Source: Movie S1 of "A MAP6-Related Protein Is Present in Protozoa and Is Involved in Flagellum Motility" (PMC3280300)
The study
The authors study TbSAXO, a protein of the trypanosome flagellum whose sequence resembles vertebrate microtubule-stabilizing proteins (MAP6). They ask where it sits, whether it binds microtubules, and what happens when its level is lowered by tetracycline-inducible RNA interference (RNAi).

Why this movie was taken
It is the "mobility test" named on the opening title card. Live procyclic-form cells, washed in PBS, were filmed by phase contrast, apparently with the 40× lens; there is no fluorescent marker. Each cell has a single flagellum in the normal state. The movie shows wild-type (parental strain) cells first, then TbSAXO RNAi cells after 72 h of induction, one after the other rather than side by side. The printed scale bar appears to read 20 µm. No clock is visible in the two frames seen; the methods mention recordings of 35 s or 184 s without clearly saying which applies here, so playback speed is uncertain.

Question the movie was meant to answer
How do individual cells move within the field of view in the wild-type and RNAi-induced populations?

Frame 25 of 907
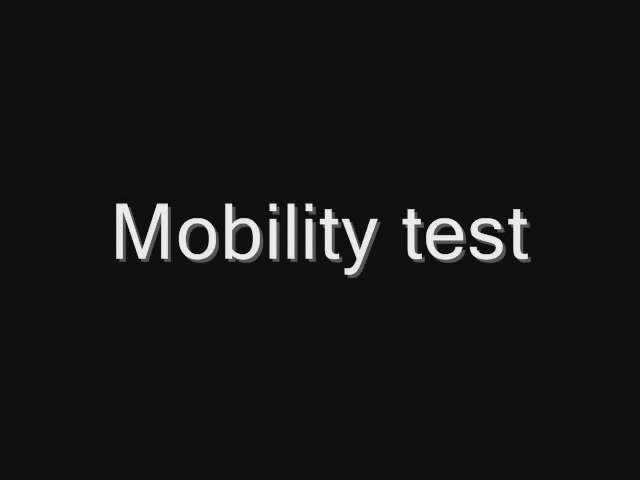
The procyclic trypanosome, the form that lives in the tsetse fly midgut, swims with a single flagellum that emerges from a pocket near the posterior end and runs attached along the cell body to a free anterior tip. Inside it, a 9+2 axoneme lies beside the paraflagellar rod, a lattice-like structure also needed for normal motility. From other work, axonemal dyneins slide neighbouring doublet microtubules to make bends that usually start at the tip and travel toward the base, pulling the cell forward flagellum tip first; base-to-tip beats can reverse or reorient it. Because the flagellum is attached, each wave also twists the body, which is stiffened by a cage of subpellicular microtubules.

TbSAXO, a flagellar protein resembling the MAP6 microtubule stabilizers, could plausibly support the axoneme so that beating is effective. The experiment lowers it by RNAi for 72 h and asks whether cells still travel, or perhaps beat without making progress. Wild-type cells come first as the reference, since washing in PBS or contact with glass could also alter swimming.

No cell is in view yet: this frame is only the "Mobility test" title card, so it says nothing about the motility of either population.

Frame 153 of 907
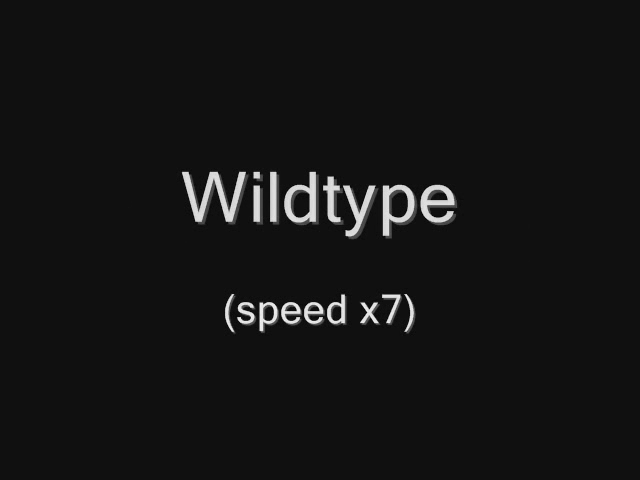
The wild-type trypanosomes are still not in view, but the title card says the coming clip runs at seven times real speed, which affects what it can say about their swimming. In other work, procyclic cells beat the flagellum many times per second yet advance only a few to some tens of micrometres per second, about a cell length or less. Speeded up sevenfold, a cell swimming at 5 µm/s would cover about 35 µm per second of playback, so its net path, pauses and turns should stand out. Individual bends will probably be too fast to follow, so the clip should report whether beating yields travel better than wave direction or dynein activity.

The playback factor, uncertain until now, is thus given for wild type. The RNAi cells can be compared by apparent speed only if their clip uses the same factor.

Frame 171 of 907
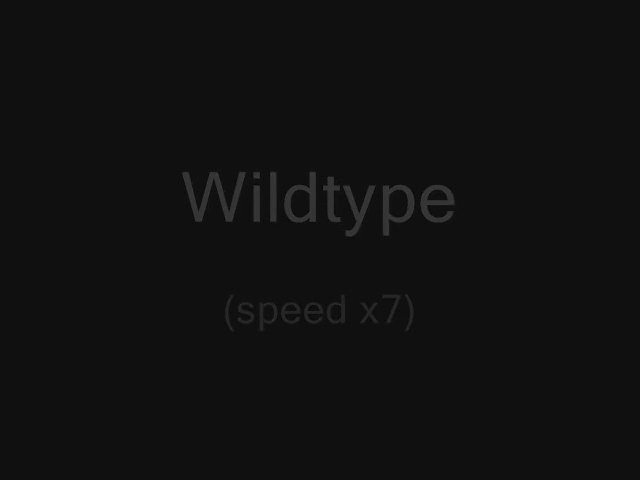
The wild-type trypanosomes have still not appeared. Only the title card fades over this interval, so nothing has yet been learned about their flagellar beating or swimming, and the earlier notes stand.

When the cells do appear, the useful distinction will be between a cell that travels under its own power and one that is merely carried. A self-propelled procyclic cell should lead with its flagellar tip, wriggle as it goes, and follow a path independent of its neighbours, whereas fluid drift would move nearby cells together in one direction whatever way they point. A cell that writhes on the spot would probably be stuck to the glass or beating without effective propulsion. Some wild-type cells may well do this too, so the share that travels is the baseline against which to judge TbSAXO loss.

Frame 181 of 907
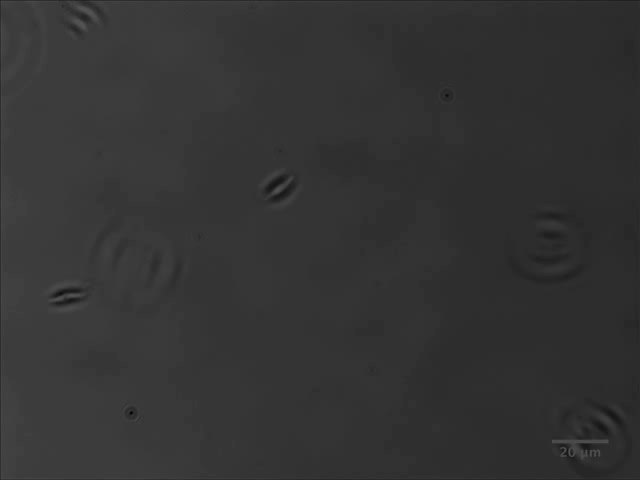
Wild-type trypanosomes are now in view, dispersed singly through the fluid at different depths. Two slender cells lie near focus, while several others appear only as ringed diffraction patterns because they sit well above or below that plane. Not all the cells, then, have settled in one layer on the glass, so at least some should be free to swim in three dimensions. Their long axes point in different directions, with no sign of alignment by flow.

The two clearer bodies span roughly 12–14 µm, less than the 20 µm or so usual for procyclic cells, probably because they are tilted or because the thin anterior end and flagellum are not resolved. Which end leads cannot yet be told.

A single view cannot show beating or travel. As cells move, a change in the rings would suggest vertical swimming or tumbling, which flat tracks would miss, and the tiny specks, probably debris, can reveal fluid drift.

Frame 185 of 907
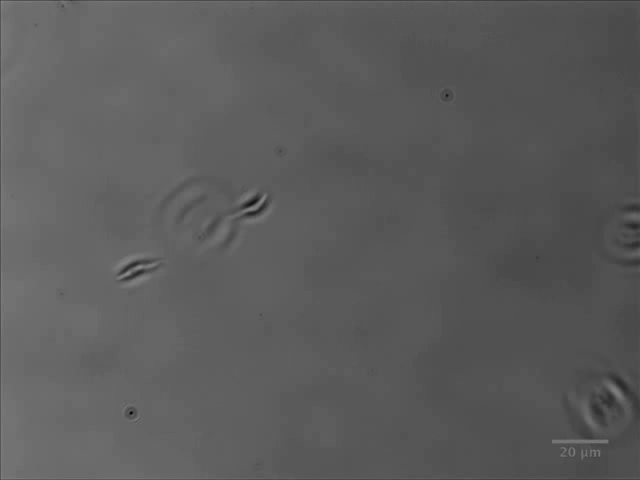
The wild-type cells are swimming under their own power. Their displacements point in different directions: two cells shifted about 27 µm on roughly parallel courses, while the cell near the centre moved about 11 µm the opposite way, which a common fluid drift cannot explain. Both in-focus cells moved roughly along their long axis with a thin end in front, probably the flagellar tip, as expected if tip-to-base waves pull the cell forward. Including that thin end, one body now measures about 16 µm, so part of the anterior was indeed unresolved before. The cell now overlapping a ringed neighbour need not be touching it, since they lie at different depths. A third cell's changed rings suggest a change in depth or tilt.

The cells held still and then shifted in one step, so the swimming seems to be sampled at intervals longer than one frame, and a single step gives no reliable speed. The two most distinct specks stayed fixed, perhaps stuck to glass or optics, so they cannot report drift as I had suggested.

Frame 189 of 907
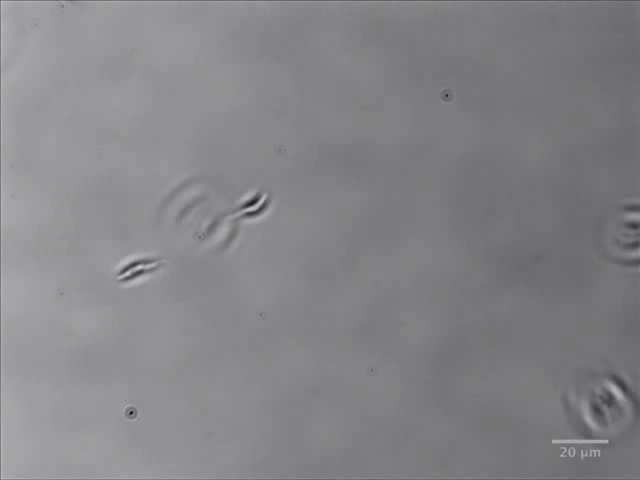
The wild-type trypanosomes show no new movement over this interval. Every body, including the curve of each in-focus cell and the rings of those at other depths, keeps the same position and shape while only the overall brightness rises. This is unlikely to be a real pause: flagella beating many times a second, played at seven times real speed, should change at least the cells' curvature, and all the cells would have to stop together. Most likely one recorded image is being held.

As this is the second hold, with a jump between them, the recording is probably sparsely sampled and each image shown for several frames. Individual flagellar bends are then lost between samples, leaving net travel as the usable readout of how well beating propels the cell. Because the first shifts were as long as a body or longer, repeated steps on the same courses are needed to be sure which cell is which.

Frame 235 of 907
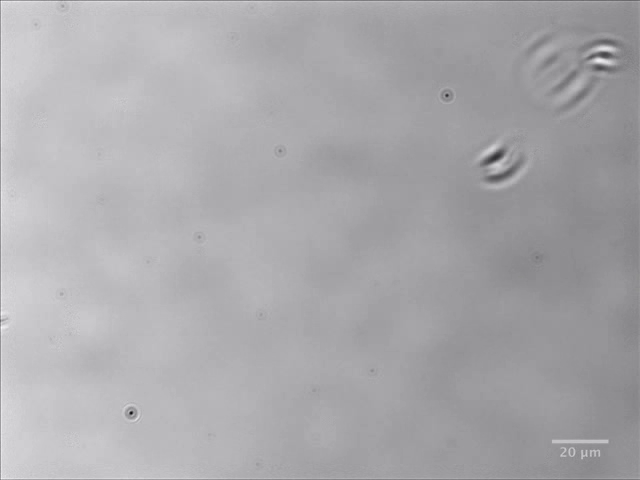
The wild-type trypanosomes swim persistently and independently, and repeated steps along the same lines now make each one traceable. The two cells near focus pass each other early on and keep their courses: one covers about 135 µm, the other about 100 µm the opposite way before reaching the edge of view, while a deeper ringed cell travels about 140 µm. Opposed paths at similar depth rule out shared drift. The faster near-focus cell advances about 20–25 µm, more than a body length, at every step. Such even progress, without long stalls or reversals, suggests sustained forward beating, probably tip-to-base waves, since the thin end leads where it is resolved.

The rightward-swimming cell blurs and its fringes rock back and forth, consistent with a change of depth and with body twisting driven by the attached flagellum. A cell entering later advances only about 15 µm in view, so wild-type pace varies. If playback is 25–30 frames per second, the faster cells make roughly 10–12 µm/s.

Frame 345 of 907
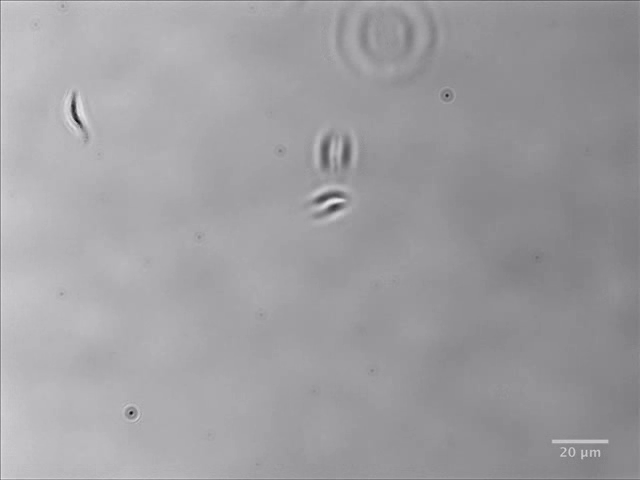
The wild-type trypanosomes keep travelling on independent headings, and one crosses much of the field. The leftward swimmer, probably the late entrant from my last note (an overlap with neighbours blurs its identity), covers almost 90 µm once it is clear. That is about 4–5 µm/s at the same assumed playback rate, less than half the earlier fast cells, so wild-type pace varies severalfold. Its steps are uneven, but it does not reverse or stall for long, so sustained forward beating probably predominates.

This cell leads with its thin end when sharply in focus, then develops double fringes as it leaves the focal plane. Its body is sinuous, then straighter, then curved again, as expected if flagellar bends deform the attached body, although the sampling cannot resolve individual waves. Another cell arrives, also thin end first; now almost 19 µm long, it supports tilt or defocus as the cause of the earlier short bodies. A third swims nearly at right angles to the leftward cell, again ruling out shared drift.

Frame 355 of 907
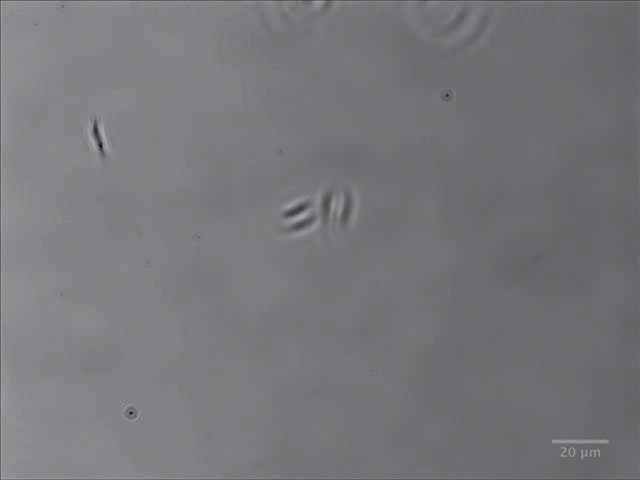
The wild-type trypanosomes are still swimming independently as their clip fades out. In a single step, the cell on the left advances about 11 µm with its thin end in front, the leftward swimmer about 12 µm, and the cell crossing its path about 20 µm, each roughly along its own long axis. Because all three had the same elapsed time, the crossing cell went almost twice as far, so the varied pace does not depend on the uncertain playback rate. Each image is held for about eight frames, so the pauses are not physiological; spread over that interval, the step is roughly 5–10 µm/s at 25–30 frames per second, within the range of the earlier paths.

The left cell straightens and its visible length drops from about 19 to 15 µm, probably through changing flagellar bend, tilt and focus. The two fringed cells keep their headings as they draw close, with no visible deflection.

The wild-type baseline is therefore sustained, flagellum-driven travel. If TbSAXO supports effective beating, its loss should shorten or disrupt such paths.

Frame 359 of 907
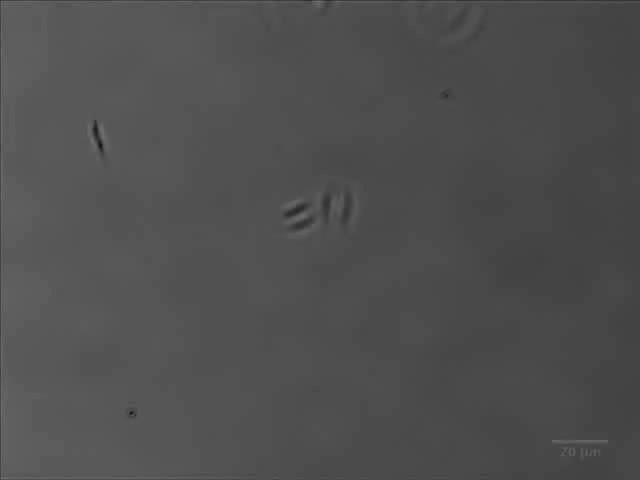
The wild-type trypanosomes show no new movement: the cell on the left and the two fringed cells beside each other keep the same position, angle and fringe pattern while the image only darkens. Cells that had just advanced half a body length or more in one step would not all stop together. This short interval simply falls within one held image, as each recorded image lasts about eight frames, so it says nothing about flagellar beating or a pause.

The hold also leaves the encounter between the two fringed cells unresolved. Whether they pass at different depths or deflect each other is not shown, and their touching fringes do not establish contact between the bodies.

The wild-type reference therefore rests on the earlier traceable paths, which were sustained and independent but varied in pace. The RNAi cells are not yet in view, so the effect of lowering TbSAXO remains untested here.

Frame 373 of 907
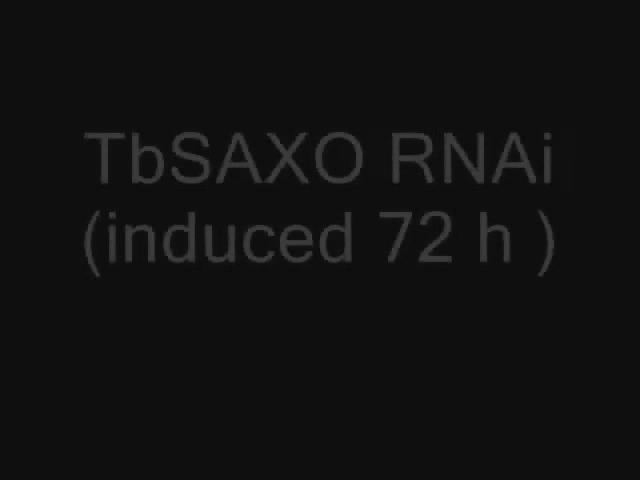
The wild-type trypanosomes make one more independent advance before their clip ends. The left cell moves about 12 µm and bends from nearly straight into a curve, the leftward cell moves about 9 µm, and the crossing cell about 18 µm. The last two separate while keeping their headings and fringe orientation, which settles their encounter: they passed without visible deflection, probably at different depths. The crossing cell again travels about twice as far as the leftward one, so the difference in pace persists.

The RNAi cells are announced but not yet visible. In culture, procyclic cells divide roughly every 10–12 h and each division adds a new flagellum, so after 72 h most flagella were probably built with TbSAXO depleted, though a few older ones could add variability. No playback factor is legible on this card so far, so comparing speeds would assume the same one.

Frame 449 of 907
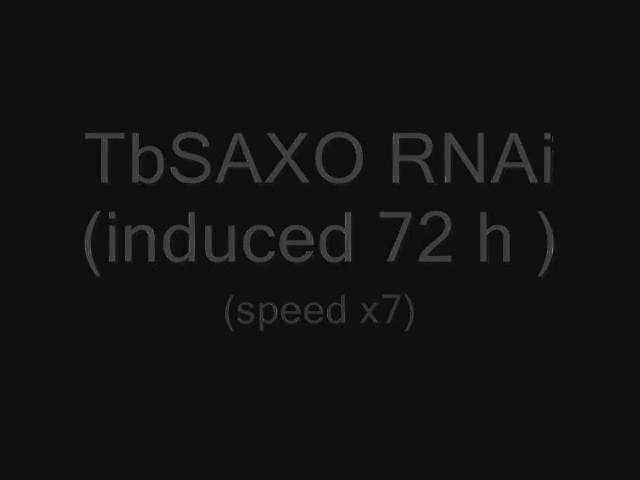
The TbSAXO-depleted trypanosomes are still not in view, so nothing has yet been learned about their flagellar beating. The title card does now give the same sevenfold speed as the wild-type clip, which removes my last note's caveat: paths and paces can be compared directly, provided both clips were sampled and magnified alike.

The form of any defect would hint at its cause. Weaker bends should give slow but still directed paths. Poorly coordinated waves, or frequent switching between tip-to-base and base-to-tip beating, should give writhing or tumbling with little net travel. A paralysed flagellum should leave the cell drifting or settling; in other work, procyclic cells lacking a paraflagellar rod sink in culture, so depth is worth watching too.

The reference is the parental strain, so a difference would fit TbSAXO loss but would not by itself exclude effects of tetracycline or of the particular RNAi line.

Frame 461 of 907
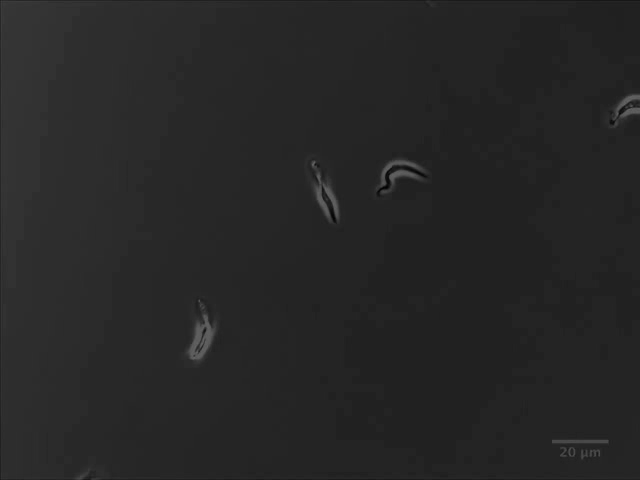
The TbSAXO-depleted trypanosomes are now in view, and they keep the slender procyclic form. The three complete cells measure about 21–27 µm along the body, so there is no gross shortening. They look longer than the 12–19 µm measured in wild type, probably because they lie flatter in the focal plane rather than because they grew.

The cells all lie at or fairly near focus, with none of the widely ringed, deeper cells of the wild-type clip. That would fit settling toward the glass, as expected if propulsion is weak, but few cells are in view and focus may simply have been set on this layer.

One cell is sharply S-bent toward one end, perhaps the flagellar end, and arched along the rest, while its neighbour is nearly straight. Such curvature fits a flagellum that can still bend the body, though a single view cannot tell active beating from a fixed shape, or show whether any cell travels.

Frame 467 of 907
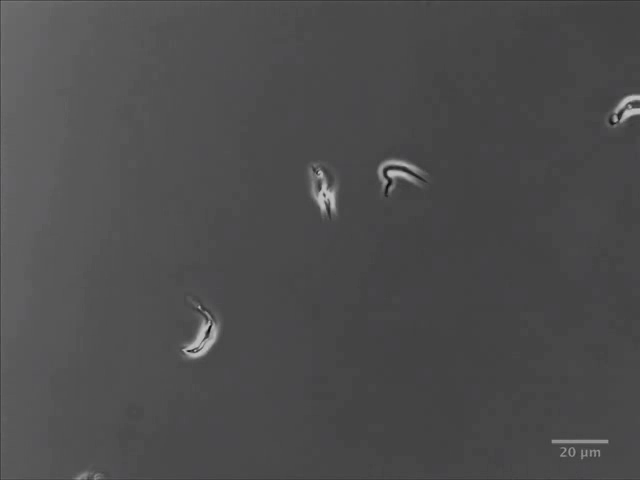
The TbSAXO-depleted trypanosomes are actively bending but scarcely travelling in this first step. The lower cell goes from slightly curved to a C-shape, the S-bent cell swings its narrow end by about 3 µm while its other end stays put, and the central cell changes its outline and fringes, probably by twisting or tilting. Such large, independent shape changes in a body stiffened by microtubules are too big for passive jostling, so the flagella are not paralysed and at least some axonemal dyneins probably still work. This settles my last note's doubt about a fixed shape.

Each body nevertheless stays within about 2–3 µm of its place, whereas tracked wild-type cells advanced about 7–25 µm per step. Wild-type images change about every eight frames and these about every six, so the steps are not quite equal in time, but that accounts for only about a third of extra distance. Bending therefore seems poorly converted into propulsion, through weak or badly coordinated waves, although sticking to the glass could also hold cells in place. The later images repeat this one, so one step cannot yet show a lasting defect.

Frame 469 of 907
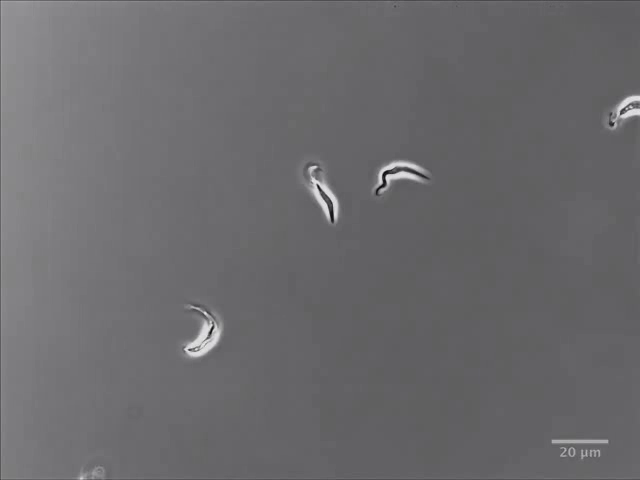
The TbSAXO-depleted trypanosomes keep bending without travelling, so a second step now repeats the first. In the S-bent cell, the sharp hook at the narrow end opens into a gentler wave and its tip swings about 3 µm, while the opposite end shifts only about 1 µm. The lower cell likewise curls its thin end inward by about 3 µm while its other end barely moves. If these thin ends are the flagellar tips, the flagellum still makes bends there, but they yield little thrust; whether each bend then travels along the body cannot be seen at this sampling.

The central cell brings one tapered end into sharp focus while the other becomes a defocused curl, so it twists or tilts about nearly the same place. That argues against its whole length being stuck to the glass, but attachment at one point could still hold it. Longer tracking is needed to separate anchoring from ineffective waves.

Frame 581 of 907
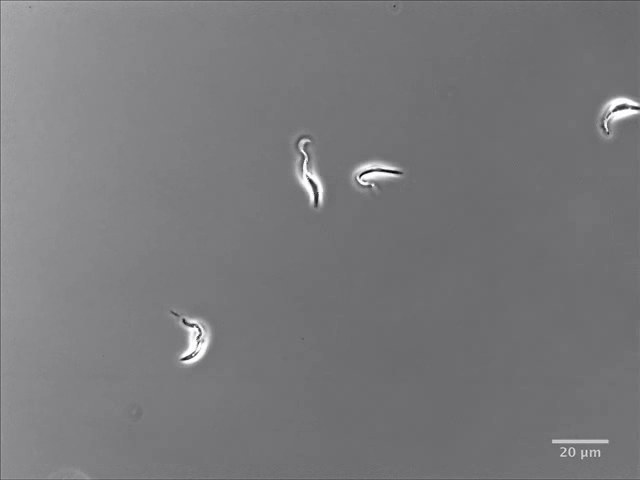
The TbSAXO-depleted trypanosomes keep beating but scarcely travel, so the poor progress now extends well beyond two steps. Each thin, probably flagellar end repeatedly curls, straightens and goes in and out of focus, while the thick end mostly just rocks: the right-hand cell of the central pair folds its thin end into a hook, and its partner switches between coils and open waves. Dynein-driven bending evidently persists, but it probably yields little thrust because waves are weak, poorly coordinated or fail to pass along the body; missing microtubule stabilization is one possible cause.

Those two cells shift only about 8–9 µm and the lower cell about 4–5 µm, whereas faster wild-type cells covered 100 µm or more in under half this playback time. The pair move roughly thin end first, but all the cells share a leftward component, so some displacement may be drift. Since both ends of the complete cells shift, fixed attachment to glass at one point, which I had left open, is now unlikely.

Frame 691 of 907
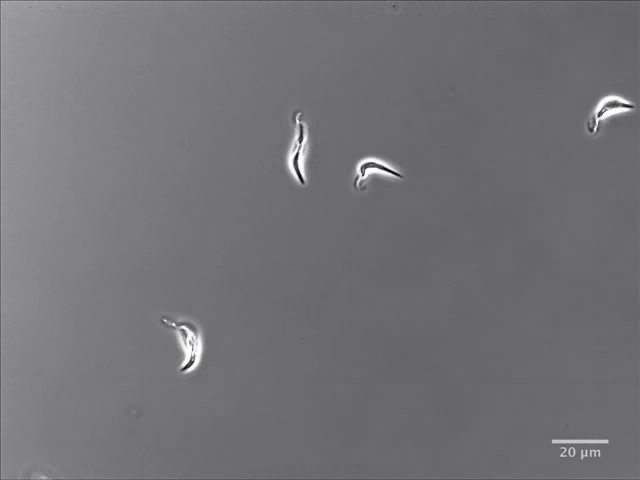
The TbSAXO-depleted trypanosomes still produce some thrust, but far too little for normal swimming. The left cell of the central pair advances steadily, probably flagellar tip first, by about 9 µm while its thin end coils and straightens. At the assumed playback rate that is roughly 0.3 µm/s, against about 4–12 µm/s in wild type. The flagellum therefore seems to pull in the normal direction but weakly; slow beating, small net bends or poor coordination along the body could each do this.

Its neighbour hooks and unhooks its thin end with almost no net travel, and the lower cell, still C-shaped, shifts only 3–4 µm, roughly sideways and away from the pair. These diverging movements mean shared drift explains little, answering my earlier caveat. The neighbour's thick end, however, stays within 1–2 µm throughout, so I dismissed local sticking too firmly for that cell. The differences could also reflect uneven knockdown.

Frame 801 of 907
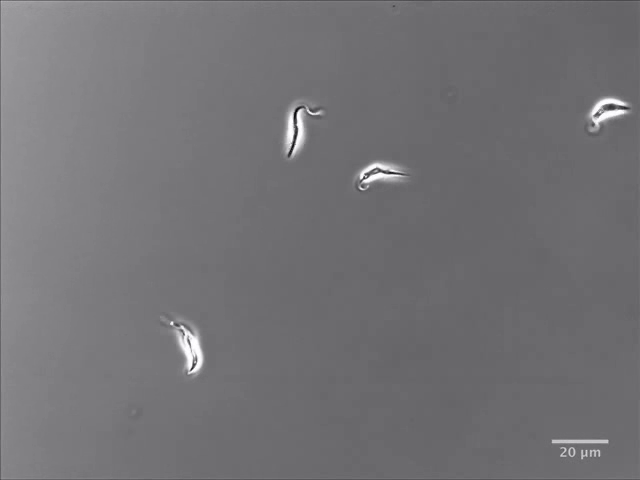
The TbSAXO-depleted trypanosomes keep bending, but their thrust is weak and intermittent, so the "steady" advance I described for the left cell of the central pair does not last. That cell's thick end barely moves at first, then advances about 9–10 µm in the later half while the body swings by some 20–30°. The thin, probably flagellar end then bends sharply sideways, nearly at right angles to the body. Even this burst is only about 0.6–0.7 µm/s at the assumed playback rate. Poorly coordinated bends could probably pull the cell forward briefly and then turn it.

Its neighbour rotates and changes focus along its body, yet keeps its hooked thin end and shifts only 2–3 µm, so local tethering remains possible. The lower cell opens from a C into a gentler curve, so that shape was not fixed. A fourth cell near the edge flexes its thin end with little travel. Bending is strongest at the thin ends, but that alone is no sign of a fault: in the study's close-up film (Movie S2) a wild-type cell also bends mainly at its thin anterior, while the thicker rear hardly moves.

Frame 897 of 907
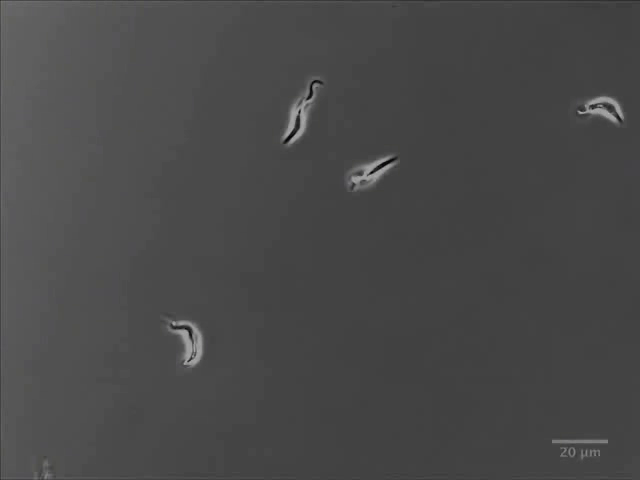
The TbSAXO-depleted trypanosomes keep bending to the end of the clip, but mostly rock and turn in place. In the left cell of the central pair, the thin end coils and reopens while the thick end swings side to side by up to about 8 µm; net progress is only about 5 µm, roughly 0.2 µm/s at the assumed playback rate. The slower traceable wild-type cell would have covered about 100 µm.

Its neighbour unhooks into an S, keeps similar curves in several views, then straightens its thick part and pivots. That thick end shifts about 7 µm, so the tethering there that I had left open is unlikely. The lower cell nearly straightens, then returns to a C, and the cell near the edge turns with little travel.

TbSAXO loss therefore leaves enough dynein activity to bend the flagellum but not to propel the cell. Slower beating and poorly coordinated bends are both possible reasons; the authors describe an RNAi cell filmed close up (Movie S2) as beating slowly and without coordination. Few cells are shown, without a rescue or uninduced control, so the axonemal cause remains an inference.

